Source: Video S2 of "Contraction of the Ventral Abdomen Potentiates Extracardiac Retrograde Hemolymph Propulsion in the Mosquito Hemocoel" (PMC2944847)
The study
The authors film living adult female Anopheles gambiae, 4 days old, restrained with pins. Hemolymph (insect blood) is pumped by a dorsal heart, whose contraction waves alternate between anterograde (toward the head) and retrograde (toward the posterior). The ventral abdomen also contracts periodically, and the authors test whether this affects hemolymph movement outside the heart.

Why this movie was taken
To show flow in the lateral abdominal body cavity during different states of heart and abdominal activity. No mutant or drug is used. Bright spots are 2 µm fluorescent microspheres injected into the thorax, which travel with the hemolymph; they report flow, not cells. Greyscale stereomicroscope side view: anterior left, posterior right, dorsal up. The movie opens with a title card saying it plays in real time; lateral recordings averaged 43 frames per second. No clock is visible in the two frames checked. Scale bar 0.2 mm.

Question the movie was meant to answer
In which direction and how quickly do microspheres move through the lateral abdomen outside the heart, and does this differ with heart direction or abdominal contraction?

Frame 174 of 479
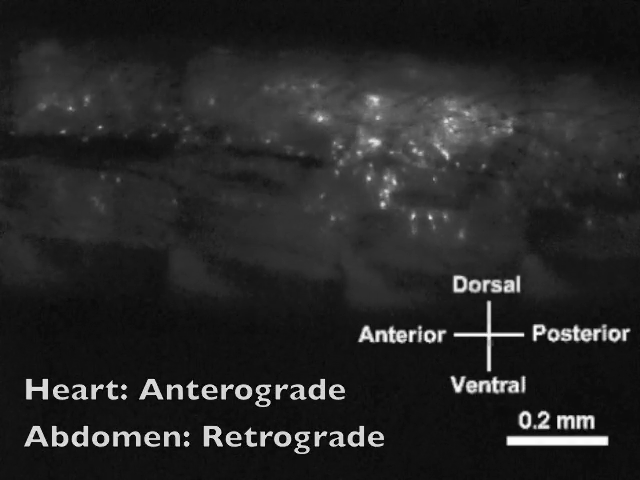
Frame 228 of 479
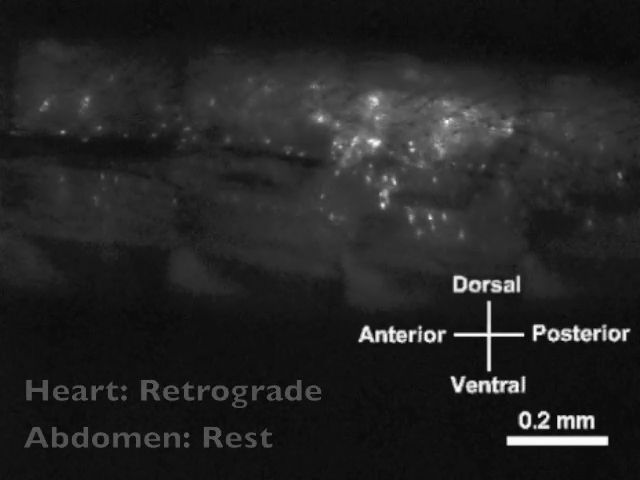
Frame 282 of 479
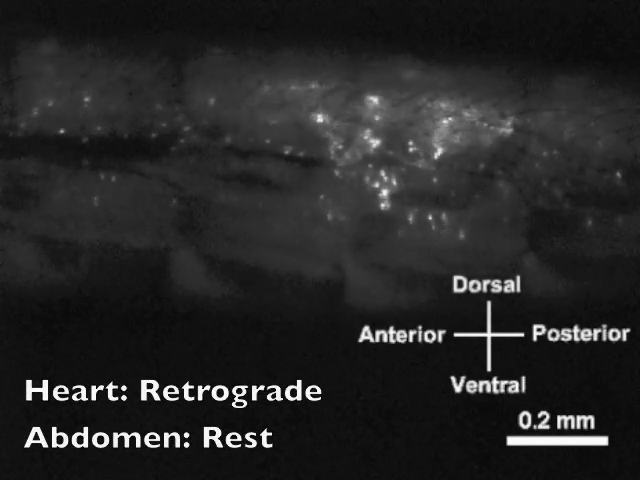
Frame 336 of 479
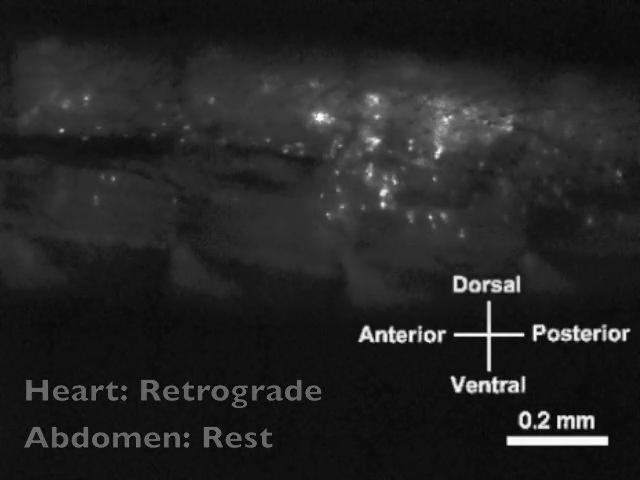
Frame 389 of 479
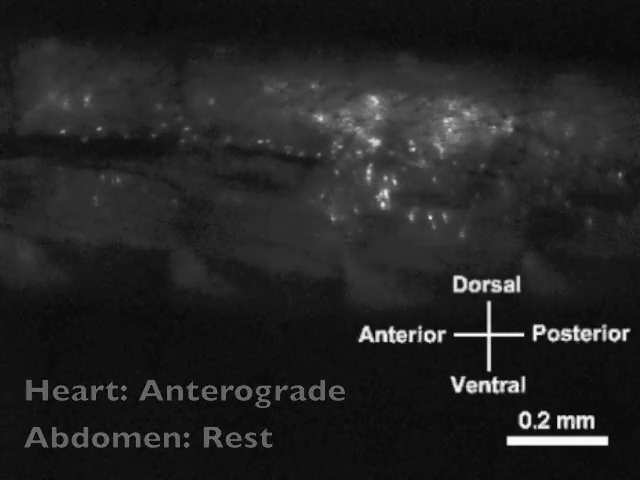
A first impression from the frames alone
A rearward wall wave makes hemolymph stall or slip forward before it moves rearward. At each contraction peak mobile beads stop or slip toward the head for a few frames, and the slip passes rearward with the wave; beads then surge rearward as the wall relaxes. A simple peristaltic push would move beads rearward during the contraction. The patches also move ventrally at the peak. Inferred alternatives: (a) the segment is squeezed by shortening and fluid leaks forward; (b) ventral displacement locally enlarges the cavity and draws fluid from the segment behind, so the rearward stroke comes on recovery; (c) tissue carries the beads.

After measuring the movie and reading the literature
Mosquito blood stalls or slips forward in waves
In one filmed mosquito, drifting beads in the flank stalled or slipped a little toward the head during each of five rearward abdominal contraction waves, farther than the nearby wall moved, before drifting rearward again.

Two tests this claim needs are missing or unfavourable. The ventral movie, S3, does not replicate it: beads there swing forward and back at heartbeat spacing even with the abdomen at rest, and one wall event has no slip. The phase of the heart during contractions, and the volume of each segment, were not measured. S1 lacks usable free beads.

What is seen, in one mosquito, is this. The ventral abdomen contracts in waves from front to back while the heart pumps forward. I removed repeated frames and separated attached from free beads. In five waves and three flank regions, free beads on average stalled or reversed in 15 of 15 cases; 11 of 15 reached 20-61 um/s toward the head. Attached neighbours stayed within about 11 um/s and were subtracted, so tissue drag does not explain the larger slips. The effect is patchy: 21 of 57 bead-events slipped more than 8 um, against 5 of 43 at rest, and the segment II evidence may come from one or two beads.

The slip falls near the local dorsal trough of the mid-segment wall or flank. It reached segment IV after II in 5 of 5 waves, although III and IV could not be ordered. Correlations with the wall are borderline against a shift null. The first reader's statement that patches move ventrally at the peak is mixed: border edges do, mid-segment wall and attached flank beads do not.

The phase favours a plain mechanism, which remains inference: a squeezed segment with open ends leaks both ways. In segment IV beads run rearward while the flank bulges, then stall or slip when it recoils, which argues against suction by a ventrally enlarging segment. A peristaltic push that does not close its channel is expected to leak backward, so the premise that simple peristalsis should only move beads rearward is too strict. A heartbeat contribution is the strongest rival; contraction spacing and front-to-back order count against it as the sole cause.

The source paper already says oscillations grow during contractions and draws backward kinks in Fig. 3A. Its speeds in Fig. 4 are unphased. What is left as new is the timing relative to the local wall. I found no insect paper reporting it (opened: PMC6465363). This is a modest refinement of a known kind, in one animal, with absolute speeds provisional because the playback may be about half real time.

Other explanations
(1) Heartbeat-driven oscillation, alone or entrained with the abdomen. For: S3 shows forward and backward motion at heartbeat spacing with the abdomen at rest; retrograde-heart flow in S2 is pulsed; 4 of 31 bead-windows in IV at rest exceed 8 um. Against: S2 slips come at contraction spacing (about 33 frames), and IV follows II in 5 of 5, opposite to an anterograde heart wave. The needed test, heart phase against slip, was not run and no calls remain. About 27%.
(2) Ventral displacement enlarges the segment and draws fluid from behind (first reader's b). For: ventral edges near borders peak near slip time. Against: in IV beads go rearward on the flank's ventral bulge and forward on recoil. The needed paired depth and width measurement cannot be made here. About 17%.
(3) Tissue carries the beads (c). Against: attached motion, at most about 11 um/s, was subtracted and pooled slips of 20-61 um/s remain in 11 of 15. It may contribute to the smallest stalls and to S3. About 3% as the full cause.
(4) Out-of-plane tilt. Neighbouring attached beads should share it and do not. About 3%.

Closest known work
Nearest paper opened: the source, PMC2944847. Same movie; reports stronger oscillations in contraction and draws backward kinks. Left as new: that in this movie the backward phase falls near the local dorsal trough of the wall and reaches segment IV after II. Also opened (passages): PMC6465363, a beetle with a posteriorly travelling abdominal peristaltic motion and no accompanying pressure pulse; no bead reflux in those passages. Search abstracts only: PMC2672055 (tracer bubbles in grasshopper heart), PMC6121077 (mosquito intracardiac retrograde flow), PMC6731493 (simulated stomach, retrograde flow when the pylorus cannot close). That non-occluding peristalsis gives local backflow is established knowledge, not tested here.

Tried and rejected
Phase correlation failed on a library argument; registration of dim tissue boxes was noisy and was replaced by ventral-edge profiles and attached beads. The path tracker stuck to static beads for bead A (160-170) and bead D (433-457), so those stretches are not used. Tissue drag was rejected by subtraction. A first velocity-versus-wall correlation gave mixed signs and sizes across regions (for II, v against dy 0.57 and 0.25; for IV-type box, 0.07 and 0.32), so the lagged test in a check is the better but still borderline one. S3 and S1 did not replicate. Playback rate: contractions come every 32-36 frames, about 0.9 Hz at 30 frames/s, versus the paper's mean 1.98 Hz (SD 0.34) and about 15 frames in S1. Either this animal is slow or S2 plays at roughly half speed; speeds could be low about twofold, phases unaffected.

